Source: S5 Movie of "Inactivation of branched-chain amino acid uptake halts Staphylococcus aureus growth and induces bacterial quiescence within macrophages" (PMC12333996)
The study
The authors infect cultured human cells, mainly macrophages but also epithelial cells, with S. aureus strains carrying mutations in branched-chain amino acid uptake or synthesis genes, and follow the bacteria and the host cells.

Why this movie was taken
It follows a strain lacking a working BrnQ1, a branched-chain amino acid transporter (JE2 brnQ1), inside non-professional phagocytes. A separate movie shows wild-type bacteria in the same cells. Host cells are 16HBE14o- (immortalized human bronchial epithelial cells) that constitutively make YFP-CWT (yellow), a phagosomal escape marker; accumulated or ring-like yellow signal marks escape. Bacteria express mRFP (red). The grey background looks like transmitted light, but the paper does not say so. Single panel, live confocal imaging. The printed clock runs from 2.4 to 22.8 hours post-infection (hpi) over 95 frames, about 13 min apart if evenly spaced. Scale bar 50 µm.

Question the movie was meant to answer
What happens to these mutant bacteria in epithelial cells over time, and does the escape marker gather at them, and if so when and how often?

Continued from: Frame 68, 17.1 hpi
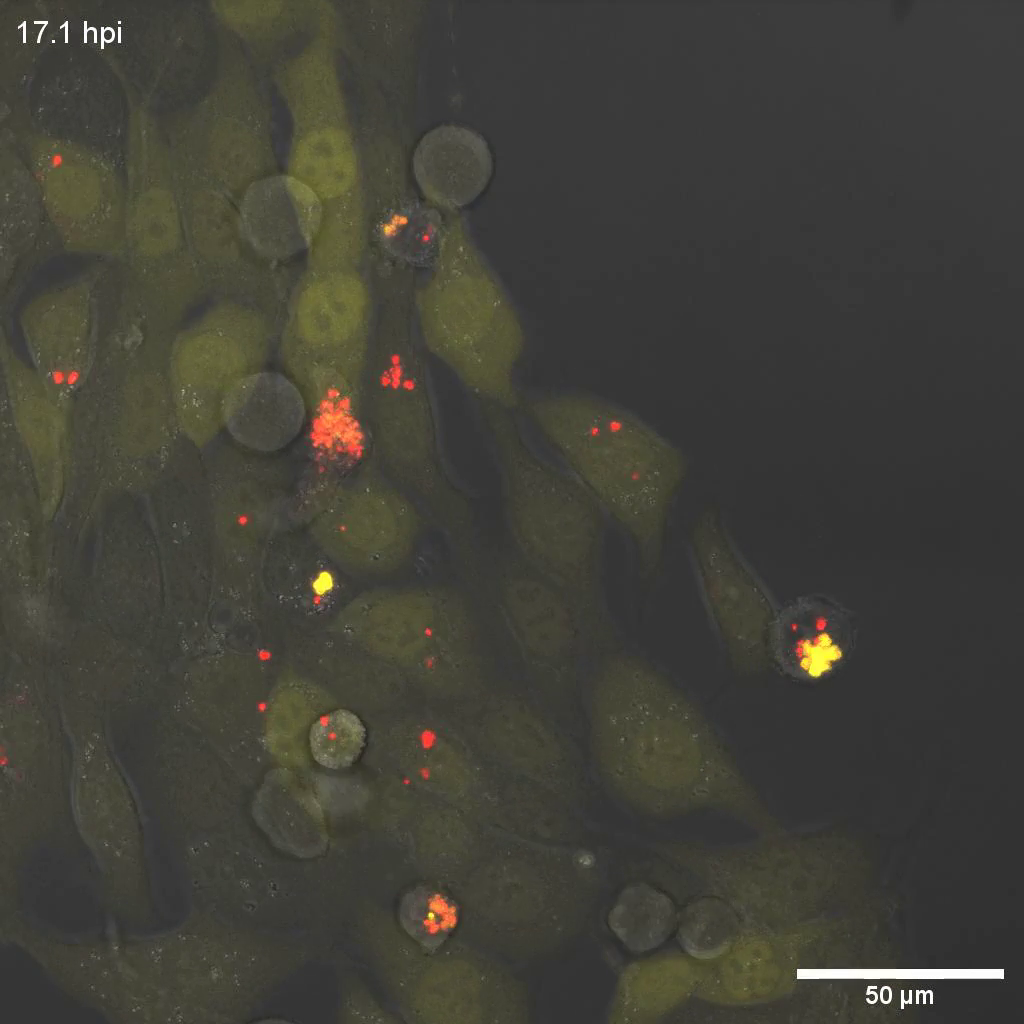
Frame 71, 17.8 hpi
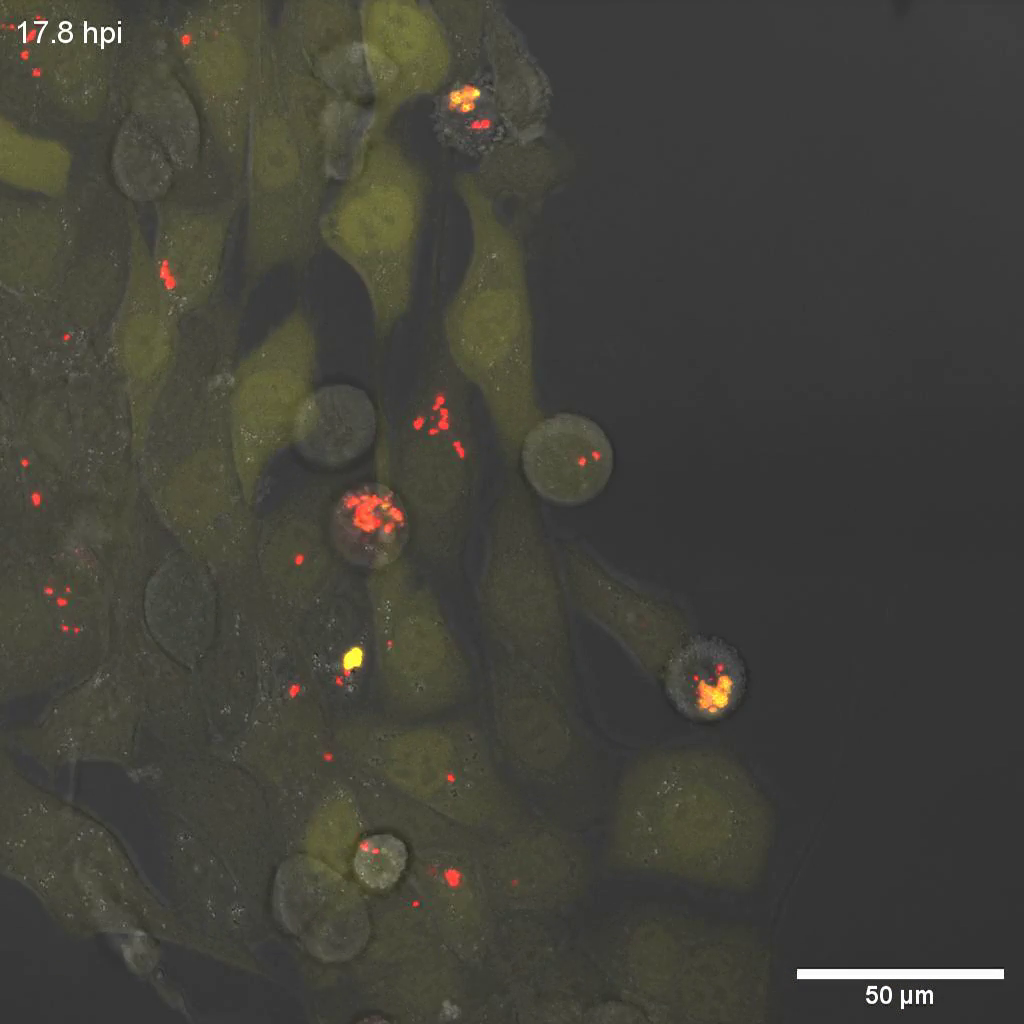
The damaged host below the bright reporter-expressing pair still encloses its escaped BrnQ1-deficient bacteria. Its trailing remnant persists to 17.5 hpi, then the cell becomes a sphere about 18 µm across by 17.8 hpi, holding loose bacterial clumps in a faint mRFP haze. My earlier reading of a host releasing its bacteria was premature: a membrane apparently still confines them, though it may be leaky. The haze could be out-of-focus bacteria or mRFP shed by lysed ones. Little YFP-CWT remains on these bacteria, as expected if reporter has run out.

The sheet-edge host stays rounded while mRFP gains over YFP-CWT, and the host at the island's top becomes rough and blebbed, consistent with continued toxicity.

No new escape is clear. The scattered mRFP-only group opens into about eight or nine spots without gaining marker, so growth and loosening remain inseparable. A spread cell carrying unmarked bacteria rounds smoothly by 17.5 hpi, probably entering mitosis. A smooth sphere near the top becomes two bodies, so division continues nearby.

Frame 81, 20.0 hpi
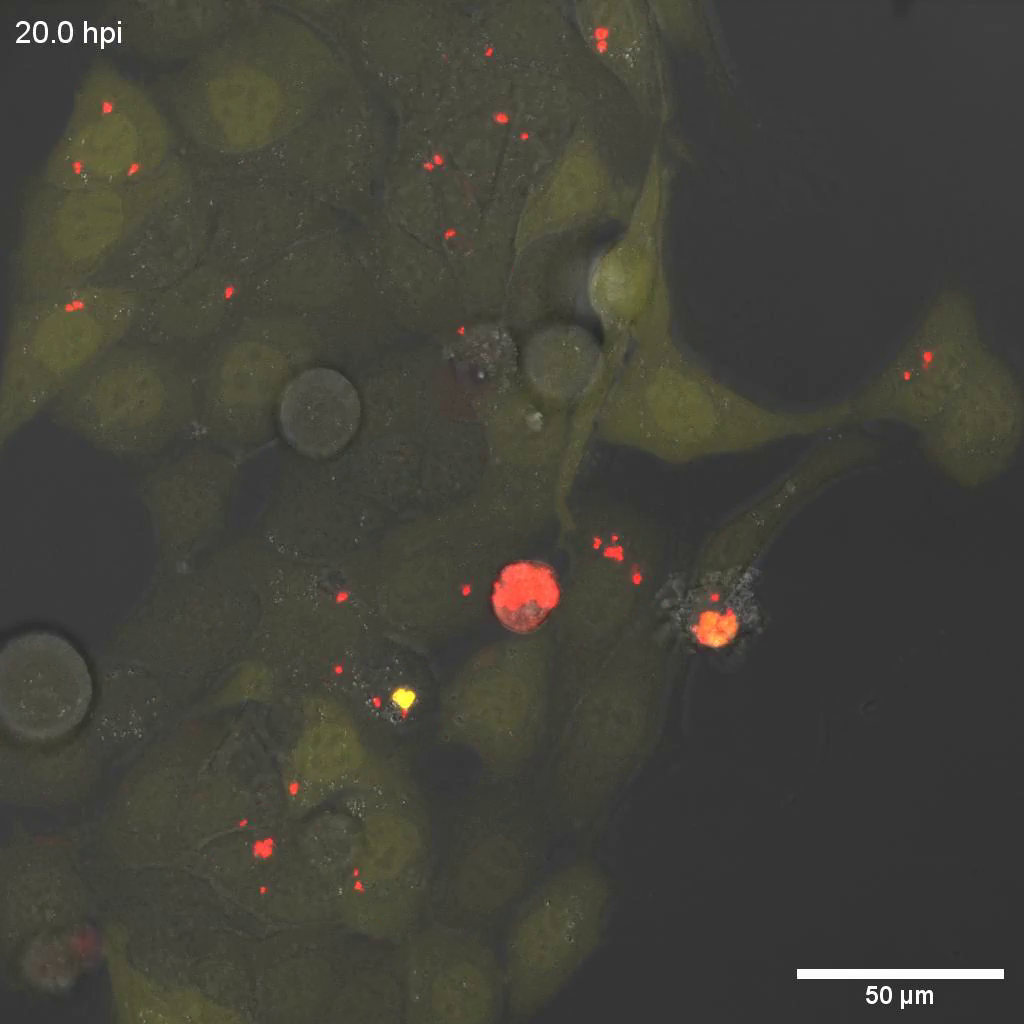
BrnQ1-deficient bacteria come to fill a failing host. In the rounded host below the former bright reporter-expressing pair, loose mRFP clumps merge into a mass filling most of the cell by 20.0 hpi, with almost no YFP-CWT, while the host stays about 16–18 µm across. The in-plane bacterial area first falls from about 74 to 47 µm² at 18.0 hpi, then rises to about 160 µm² at 20.0 hpi. The same mass covered about 130 µm² just before the host rounded, so the dip and much of the refilling probably reflect bacteria leaving and re-entering the optical plane. The excess over that earlier area, on top of hours of steady enlargement, supports continued slow growth, perhaps fed by amino acids from degraded host protein or entering through a leaky membrane.

The sheet-edge host loses its smooth outline and becomes ragged granular material around still-marked bacteria, making death likely. Elsewhere, the compact YFP-CWT focus barely changes, and the scattered mRFP-only group neither expands nor gains marker. No new escape is clear.

The rounded cell with two unmarked spots divides by 18.2 hpi, blebs and respreads, so carrying non-growing bacteria still permits mitosis.

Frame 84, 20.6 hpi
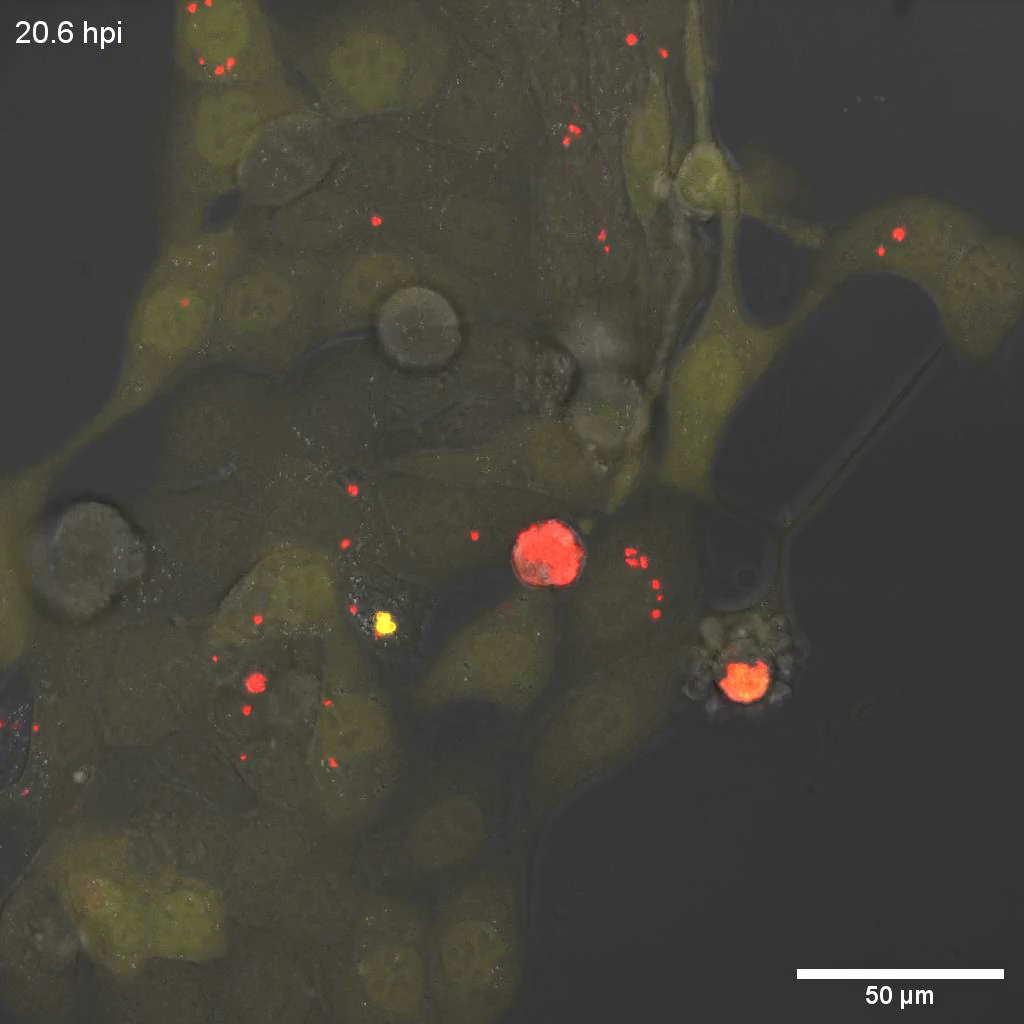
Bacteria lacking BrnQ1 have nearly filled the failing host below the former reporter-bright pair. Between 20.0 and 20.6 hpi, mRFP spreads into most of the remaining pale region, leaving a small pocket, while the cell stays a sphere about 17 µm across. This supports continued growth inside an intact boundary, although rotation of the mass could hide or expose the pocket.

The sheet-edge host shifts from fine granular material to a rosette of smooth lobes, most simply large membrane blebs from a dying cell losing cortical support. Some of its membrane therefore probably still encloses material. Its bacterial mass stays about 11–12 µm while mRFP gains slightly over YFP-CWT.

No new escape is clear. The compact YFP-CWT focus remains near 6 µm beside unmarked spots, and the mRFP-only group stretches from a clump into an arc without clear growth, probably by vacuole movement. One large uninfected-looking sphere becomes rough-edged, perhaps beginning division.

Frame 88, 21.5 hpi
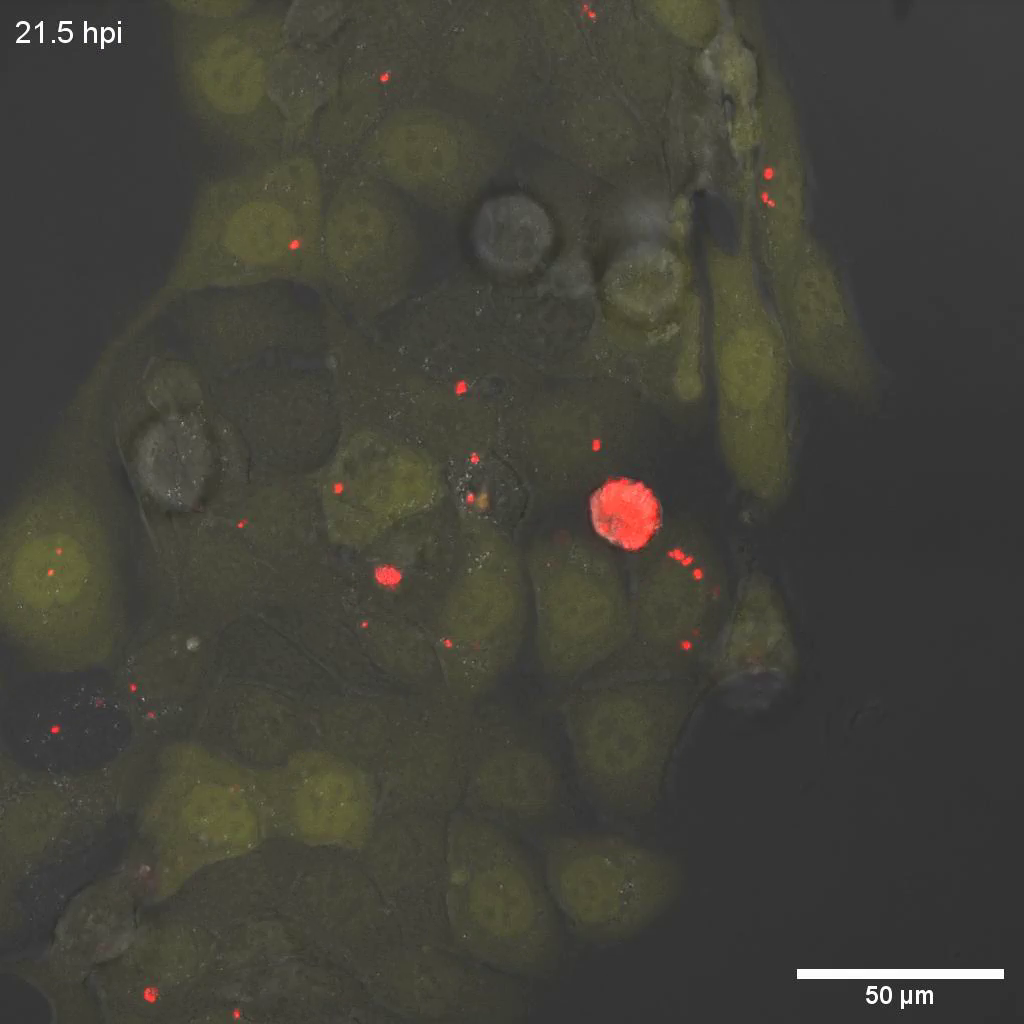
The dying sheet-edge host loses its hold on the escaped BrnQ1-deficient bacteria. Its blebs swell and extend into the gap by 20.8–21.1 hpi while the compact marked mass breaks into separate, mRFP-dominated clumps. By 21.5 hpi only faint mRFP remains there beside a dark remnant. Breakdown with bacterial dispersal is plausible, but the mass may also have lifted out of the optical plane, so release is not proven.

The neighbouring failing host is still a sphere about 17 µm across, and its last pale pocket nearly disappears, strengthening the case that bacteria multiplied to fill it.

Bacteria may also multiply without exposing their walls to the reporter. In a spread cell, one compact mRFP-only mass enlarges from about 18 to 24 µm² without YFP-CWT, probably inside a vacuole; clumping or too little reporter could give the same picture.

The compact YFP-CWT focus is bright until 21.1 hpi, then dims sharply in both signals as its granular host becomes oval. Unmarked spots nearby stay sharp, so local movement out of focus is likelier than loss of escape.

No new escape is clear, and the unmarked arc shows no clear growth. The rough-edged sphere becomes lobed by 20.8 hpi, probably dividing with blebbing.

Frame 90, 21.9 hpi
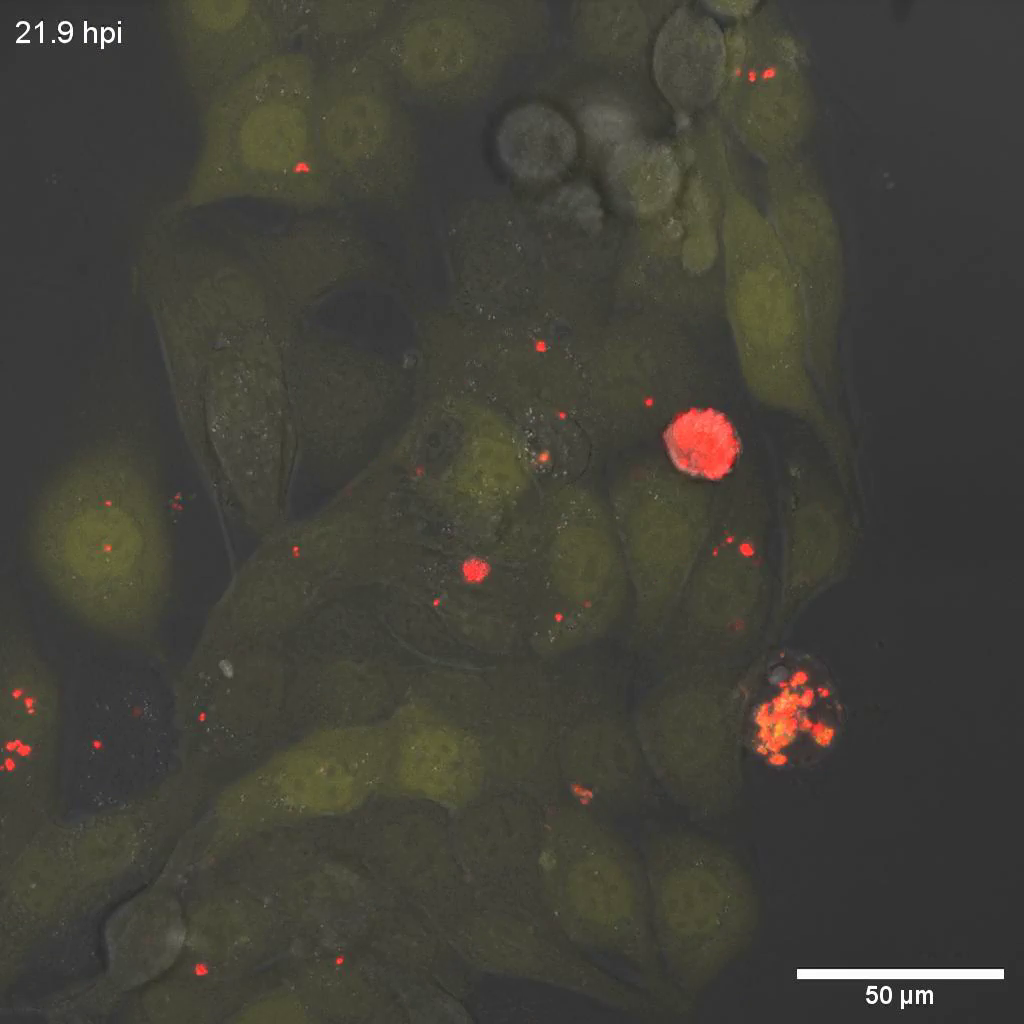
The sheet-edge host has not yet lost all its BrnQ1-deficient bacteria. At 21.7 hpi they return to view inside a thin-walled, reporter-poor sphere about 25 µm across, still strongly YFP-CWT-marked, so the fading I read at 21.5 hpi as plausible dispersal was mostly loss of focus. The bacterial mass now spreads over about 20 µm instead of 11–12 µm, in lobed clumps within a clear interior. This ghost-like swelling suggests a dead or leaky cell whose remaining membrane still encloses loosened bacteria, with some growth possible. One small clump lies just outside the sphere at 21.7 hpi and is gone by 21.9 hpi, so limited release is plausible.

The neighbouring host stays a sphere about 18 µm across, almost completely filled. The compact focus regains weak YFP-CWT at 21.9 hpi, supporting the focus explanation for its dimming.

No new escape is clear: the mRFP-only arc regroups, and an unmarked cluster enters with another cell. One rounded cell elongates and flattens, so damage remains confined to a few hosts.

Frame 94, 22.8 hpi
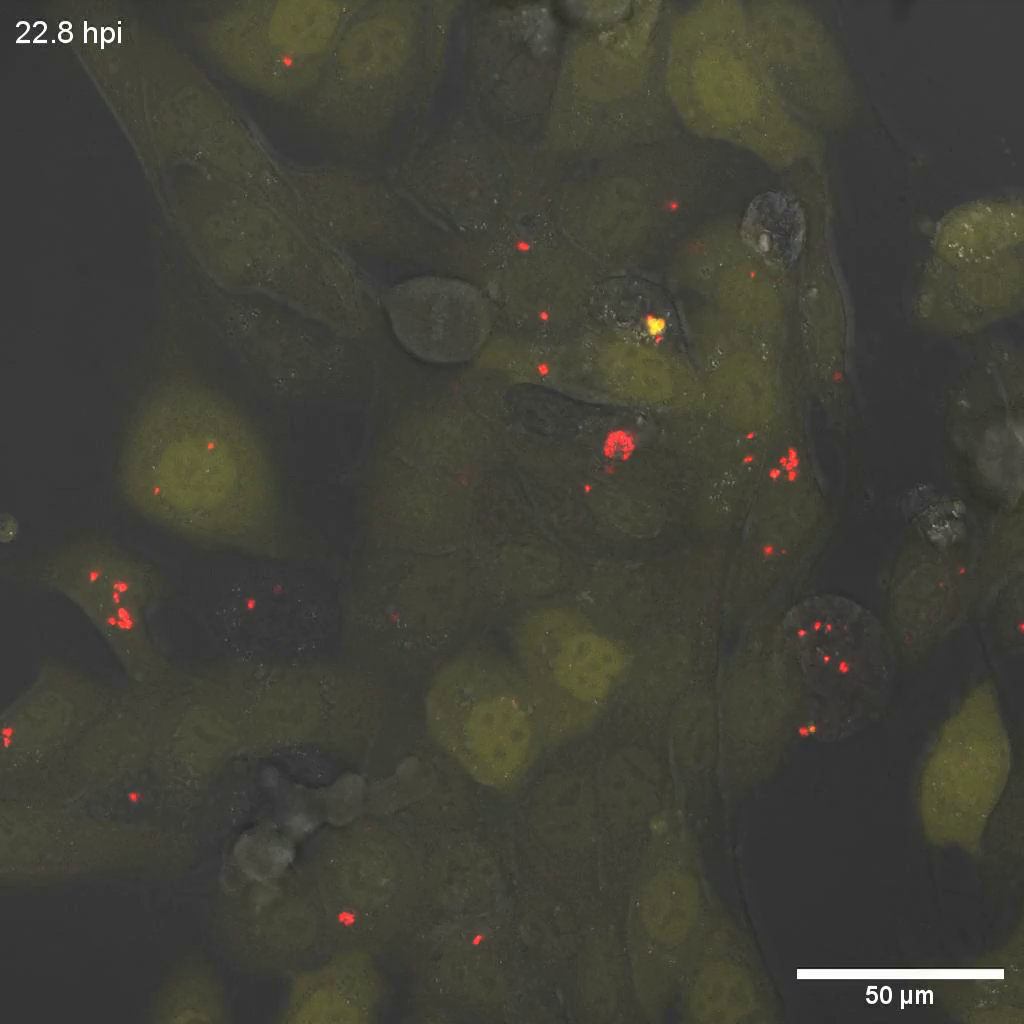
Two failing hosts appear to give up most of their BrnQ1-deficient bacteria in the last hour. The packed sphere's mRFP area falls from about 220 to 160 µm² at 22.2 hpi and 20 µm² at 22.4 hpi, and at 22.8 hpi a shrunken granular remnant about 15 µm across shows none. Because the remnant stays visible while the bacteria vanish, rupture and release is likelier than lost focus alone. Bacterial lysis could contribute: related escape assays keep lysostaphin in the medium, which would attack exposed bacteria [PMC8443034], though its use here is not known. The ghost-like host swells to roughly 27 by 35 µm as its mass thins to scattered spots with almost no YFP-CWT. A faint mRFP haze inside at 22.4–22.6 hpi may be leaked protein or defocused bacteria.

The compact focus regains strong YFP-CWT without expanding, so its dimming was probably a matter of focus. One mRFP-only group opens out, and another, still unmarked, grows to about 32 µm² and forms a ring, suggesting bacteria multiplying along the inside of a vacuole.

No lasting new escape is clear, and a lower cell rounds then becomes lobed, probably dividing. Overall, escape without BrnQ1 is asynchronous and involves a minority of spots; slow growth follows most lasting escapes, while host filling and death stay confined to a few cells.

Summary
The epithelial cells engulf BrnQ1-deficient *S. aureus*, and host-made YFP-CWT reaches the bacterial wall only where the phagosome breaks. At 2.4 hpi the bacteria are small mRFP spots without marker. Onsets in view follow at about 2.8, 3.5, 8.3–8.7, 12.5 and 15.5 hpi, each on single spots, so vacuoles appear to rupture independently. One further spot gains and loses the marker twice (8.7–9.2 and 10.1–10.7 hpi). Six marked foci are in view at 11.2 hpi and about eight at 14.4 hpi, several of which arrived already marked. Most spots stay unmarked, even beside escaped bacteria.

After lasting escape, most groups grow slowly. The central focus, probably the earliest-marked one, goes from about 25 µm² at 9.4 hpi to 54 at 13.3, 112 at 16.7 and 220 µm² at 21.9 hpi, when it fills its rounded host. Another roughly quadruples between 12.7 and 17.3 hpi. A compact one only about doubles, then stalls. The grape-like focus never grows; it shows no detectable mRFP over its mass by about 14 hpi and is gone by 15.5 hpi. Hosts of large groups turn granular and round up from about 14–15 hpi, and two lose most of their bacteria by 22.8 hpi. Meanwhile the epithelium keeps migrating and dividing, including cells carrying unmarked bacteria.

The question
BrnQ1-deficient bacteria can escape: YFP-CWT is absent at 2.4 hpi and gathers by about 2.8 hpi. Escape is asynchronous and limited to a minority of spots. Growth after it takes many hours, while a followed group of unmarked bacteria keeps a steady total area from about 14 to 20 hpi; one unmarked mass does enlarge late.

How often escape occurs cannot be measured, because cells enter and leave view, focus changes, and dim reporter cells may hide events. The companion wild-type movie starts with a similar number of spots, but shows several marked foci by 3.5 hpi and rounded hosts packed with bacteria by about 6–8 hpi. In this movie no comparable mass forms before about 15 hpi. This fits delayed growth, and perhaps fewer early escapes, without BrnQ1, but it compares only one field per strain.

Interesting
1. Escaped bacteria have very unequal fates: steady growth, stalling, or apparent death. Local amino acid supply, reporter load or host defence could decide. Confidence is high in the divergence, low in its cause. Track volumes in 3D with a membrane-leak dye and a bacterial viability reporter, and vary branched-chain amino acids or complement *brnQ1*.

2. Hosts with unmarked bacteria divide, and visible bacteria can go to one daughter (around 14 and 16 hpi). Mitosis may dilute and spread quiescent bacteria. Confidence is high in division, moderate in uneven inheritance. Trace lineages with 3D imaging, phagosomal markers and a bacterial division-dilution reporter.

3. The two signals can separate in either direction. YFP-CWT thins as large groups grow, leaving the packed host nearly unmarked at 20.0 hpi, whereas the grape-like focus keeps YFP-CWT after losing mRFP. Late escaped bacteria could be miscounted as enclosed, and dead ones as living. Confidence is moderate; focus and reporter aggregation contribute. Use inducible reporter expression, a constitutive cytosolic control and a second vacuole-damage marker such as galectin-3.

